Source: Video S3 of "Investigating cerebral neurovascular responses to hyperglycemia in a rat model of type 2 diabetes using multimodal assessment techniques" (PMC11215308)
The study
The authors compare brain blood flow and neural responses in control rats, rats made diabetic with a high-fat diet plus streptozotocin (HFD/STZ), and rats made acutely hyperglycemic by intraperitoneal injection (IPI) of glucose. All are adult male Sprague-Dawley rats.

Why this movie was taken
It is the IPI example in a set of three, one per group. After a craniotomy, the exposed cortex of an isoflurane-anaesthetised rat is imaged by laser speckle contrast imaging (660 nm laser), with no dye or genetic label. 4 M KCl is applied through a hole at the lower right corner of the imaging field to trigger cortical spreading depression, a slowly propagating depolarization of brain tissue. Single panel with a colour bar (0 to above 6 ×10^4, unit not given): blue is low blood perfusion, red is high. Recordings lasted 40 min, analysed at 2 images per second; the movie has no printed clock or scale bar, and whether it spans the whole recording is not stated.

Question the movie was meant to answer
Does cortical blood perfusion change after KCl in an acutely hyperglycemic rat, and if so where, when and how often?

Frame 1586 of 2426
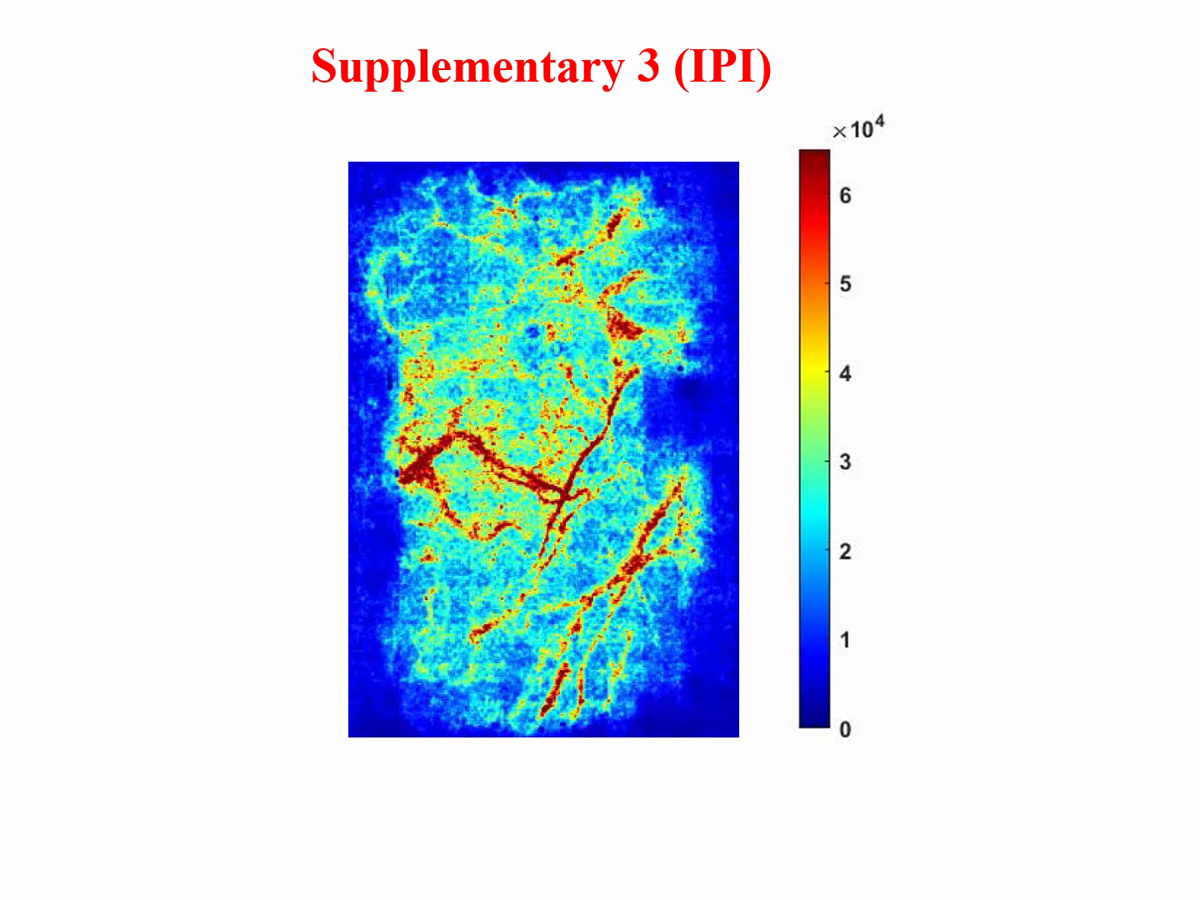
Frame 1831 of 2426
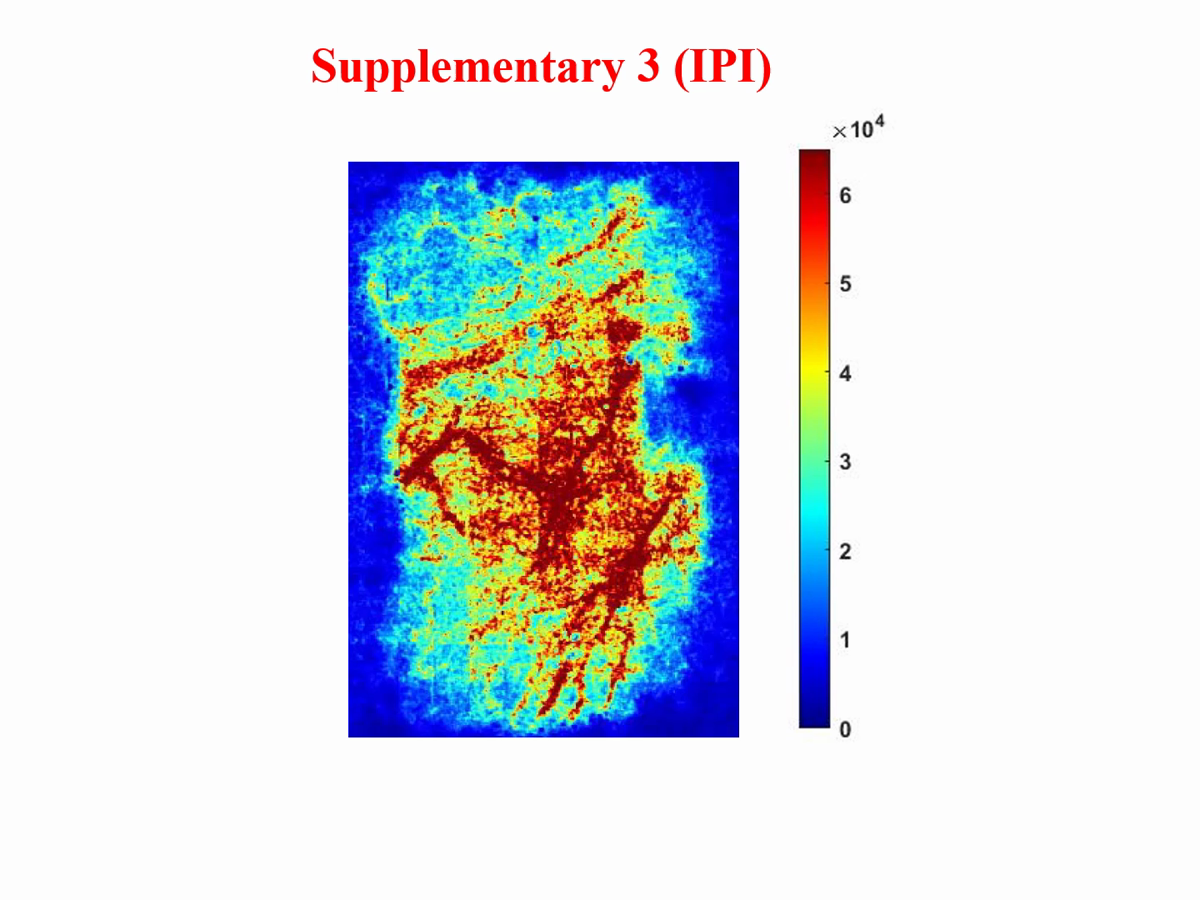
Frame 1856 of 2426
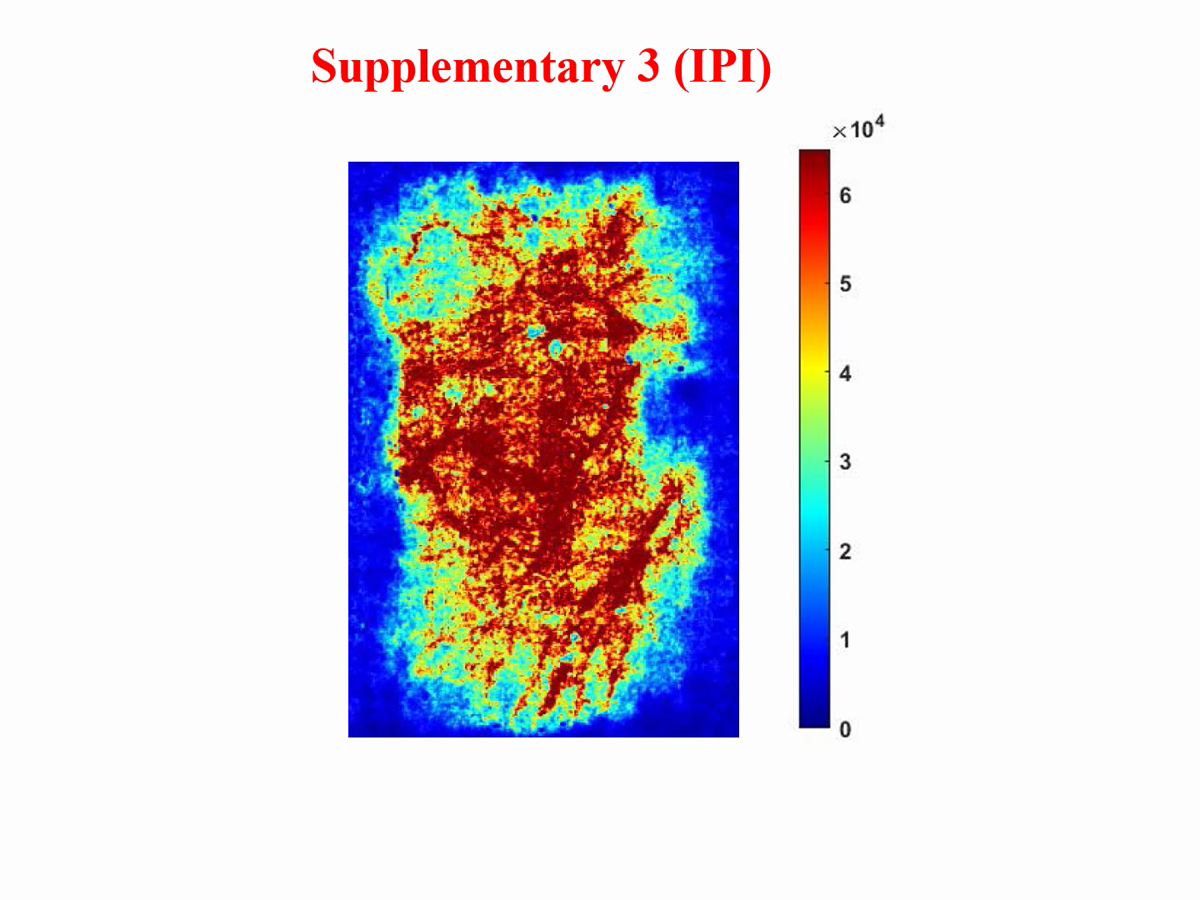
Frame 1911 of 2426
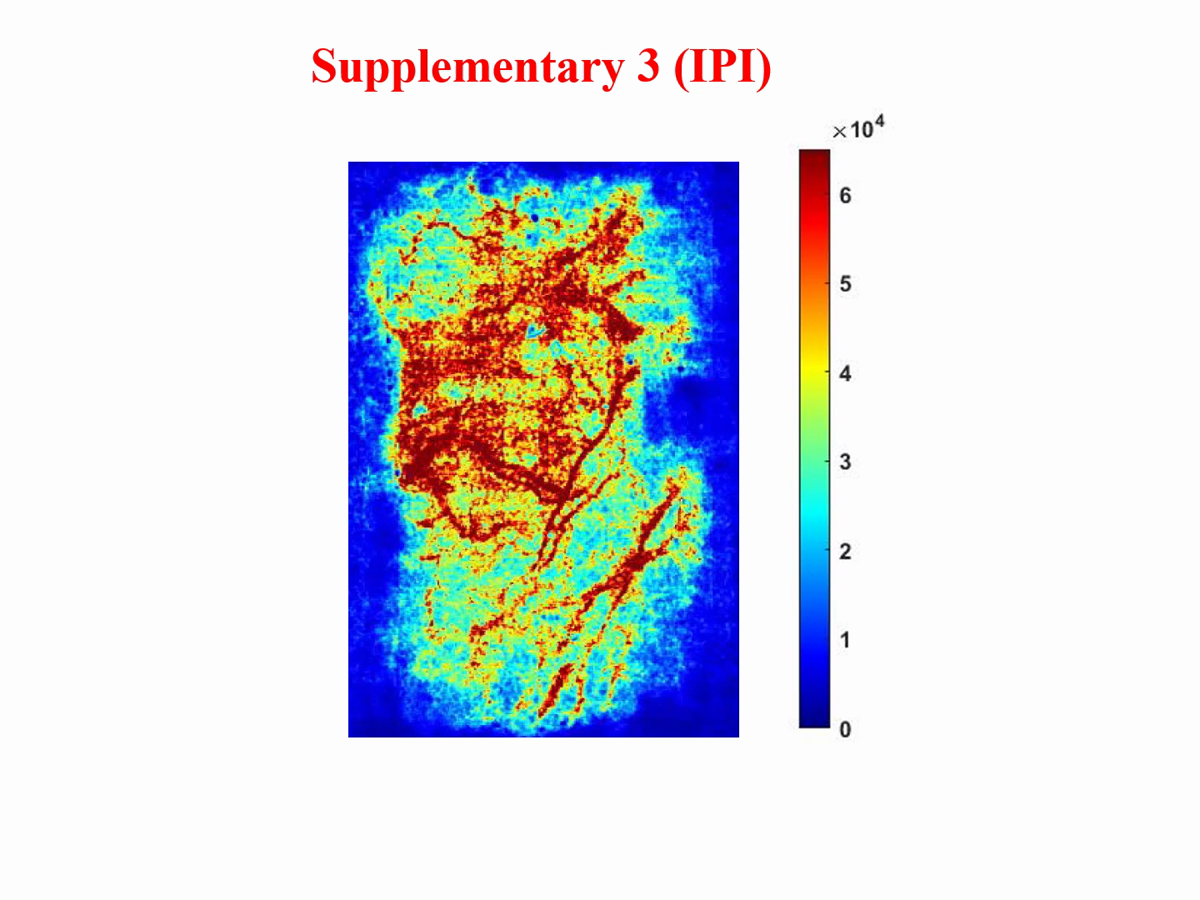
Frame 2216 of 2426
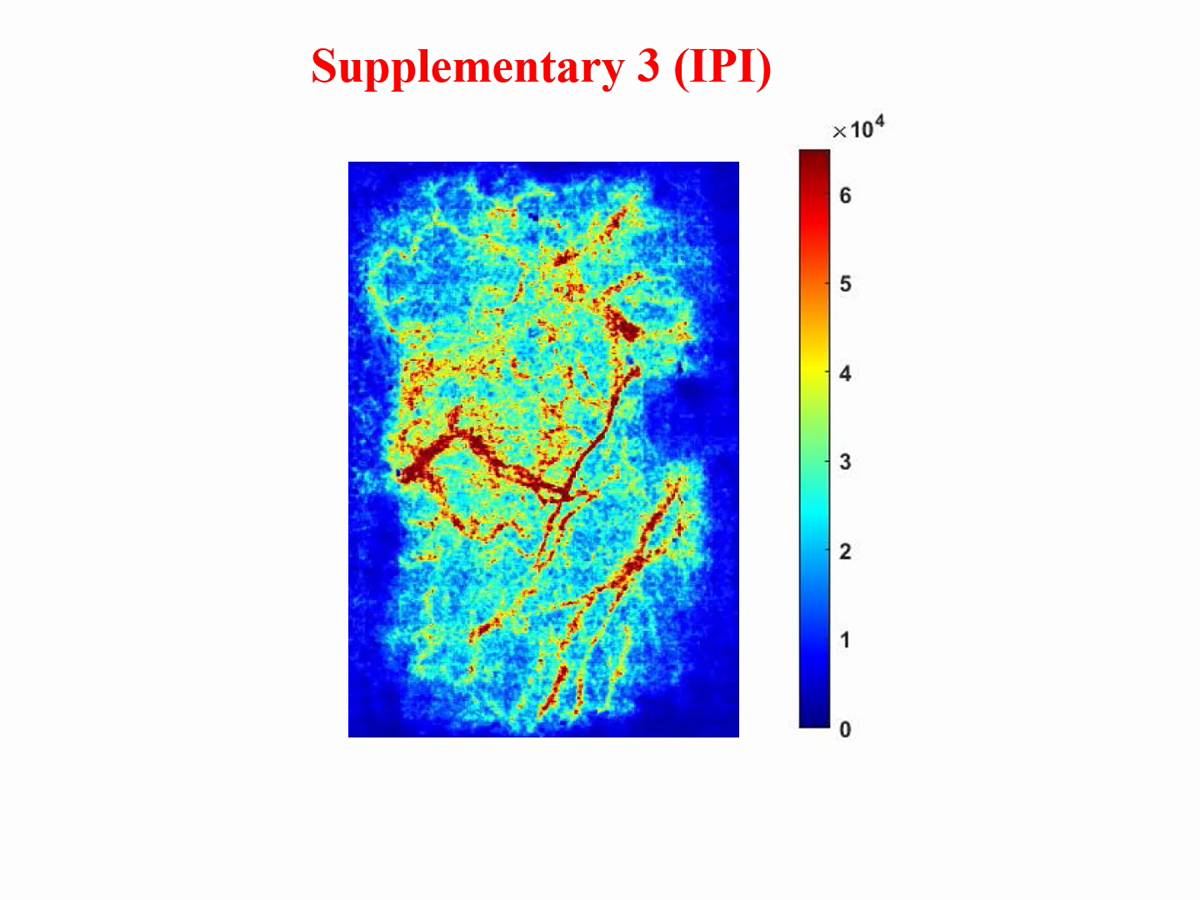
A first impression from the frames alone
An upper-right vessel hub loses flow just before each surge, then recovers. The hub is saturated in frames 1107 and 1729, clearly weaker in 1176 and 1798 as the band next to it brightens, and strong again by 1216 and 1831-1856. The notes report thinning before all four waves. Flow therefore falls in one vessel while a neighbour gains, at a time when the surrounding tissue has barely changed. A brief constriction ahead of the depolarization and diversion of flow into the newly dilated band both predict this. No broad dip in parenchymal flow is seen, so the pre-surge fall would be confined to a vessel and missed by regional averaging. The anticorrelation with the band favours diversion slightly, but that is inference.

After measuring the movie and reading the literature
One vessel segment dims before every surge
In one rat's exposed brain, a short surface-vessel segment lost flow signal before each of four spreading waves of raised blood flow, while some nearby vessels gained, and it recovered as the wave reached it; the cause is untested.

What decides the mechanism could not be tested: the movies give no vessel type, flow direction, diameter or depolarization time. What can be counted is the dip, present before 4 of 4 waves in one rat.

Four waves of raised flow cross this cortex, each appearing first at the lower right. Before all four, one connected patch falls, and it is the hub the first reader described. Its signal drops 21-29%, and its contrast above background by about half, while tissue beside it falls at most 6%. Clipping makes these lower bounds. In non-wave windows the hub never falls by more than 0.29 units over a comparable interval; before waves it falls 1.13-1.44. Registration is stable and most neighbours hold or brighten.

The decline is a distinct break, not slow drift, within 17 frames of the rise at the origin. It ends as nearby tissue starts to rise, 5-10 frames after each trough. The hub therefore dims before local hyperaemia.

I lean towards redistribution (45%). The band side of the junction gains in all four waves and the limb beyond the hub changes little, as if it changed supplier. The evidence is not one-sided. The hub moves before the band in 3 of 4 waves, the opposite of what simple diversion predicts, though the lags are close to the sampling step. In wave 3 the limb and stem also fall (-8%, -11%). In the diabetic rat one vessel fades along its length before its only wave, which suits constriction (35%), and again near frame 96 with no wave or measured partner. Other vessels dip without waves too, so spontaneous change keeps 15%. Width cannot be measured in the double-stranded hub. Connection and flow direction are inferred.

The control movie has no region falling in 4 or more of 6 waves, but single-wave falls occur at two places and its image quality is poorer. One movie per group allows no claim about hyperglycaemia.

The paper text I read and Figs 5 and 6 do not report this; the stills miss the troughs and the traces are averages. The nearest paper I opened, PMC9714680, reports initial hypoperfusion in 11 of 12 rat events; mice show it as well. What remains new is a repeating dip confined to one surface segment while neighbours gain. Brennan 2007 was not opened and may hold a precedent. Direction-sensitive OCT or red-cell tracking with DC recording at the junction would decide.

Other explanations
1. Arterial constriction ahead of the wave, about 35%. For: pre-hyperaemic constriction is proposed in print; hub leads band in 3 of 4; the HFD/STZ vessel fades on both sides of a trunk it seems to cross and recovers after local tissue rises; the upper strand dips later, in 3 waves. Against: the limb beyond the hub does not fall consistently; no narrowing can be shown (apparent half-maximum width rises from 19-21 to 23-27 px because a parallel strand remains); the upper strand gains first.
2. Spontaneous vasomotion or arterial pressure change, about 15%. For: HFD/STZ dips without a clear wave and a non-wave dip in another IPI vessel near 2110-2160. Against: this hub falls before 4 of 4 waves and not in the non-wave windows.
3. Artefact of motion, focus, fluid or display, about 5%. Against: shift at most 0.2 px; adjacent vessels mostly steady or brighter. Fluid near the dark patch at the right edge cannot be fully excluded.
4. Slow post-wave drift. Rejected: a break in slope in all four waves.

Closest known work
Nearest opened: PMC9714680 (passages): ultrafast Doppler in KCl-treated SD rats; initial hypoperfusion (-9.5% blood volume) in 11 of 12 events, attributed to transient constriction, before hyperaemia; arterioles and venules differ. Same: species, trigger and a brief fall before the rise. Differs: tissue regions and penetrating vessels. Left as new: a repeated fall confined to one surface segment while neighbouring vessels gain.
PMC10454766 (passages): speckle imaging in mice; initial CBF fall with high K+, attributed to direct smooth-muscle depolarization; pooled flow, not single vessels.
PMC6856663 (passages): rat pial arterioles dilate then constrict with SD; no pre-wave loss in the passages read.
PMC7393358 (passages): heterogeneous KCl-CSD propagation; the search words met only its references.
Brennan 2007, pial vessel responses in CSD, is cited in PMC9714680 but was not opened; it may hold a vessel-specific precedent.

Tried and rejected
Motion (shift at most 0.2 px); slow drift (breakpoints and null); clipping as the cause (clipping hides falls, and the hub's saturated fraction drops to near zero at the troughs). Width as evidence of constriction failed: two strands lie in the profile. Hub-band order failed to separate causes and leaned against diversion. The unguided drop search flagged many regions, including non-wave ones in all three movies, so repetition at wave onset, not a single fall, is the evidence.

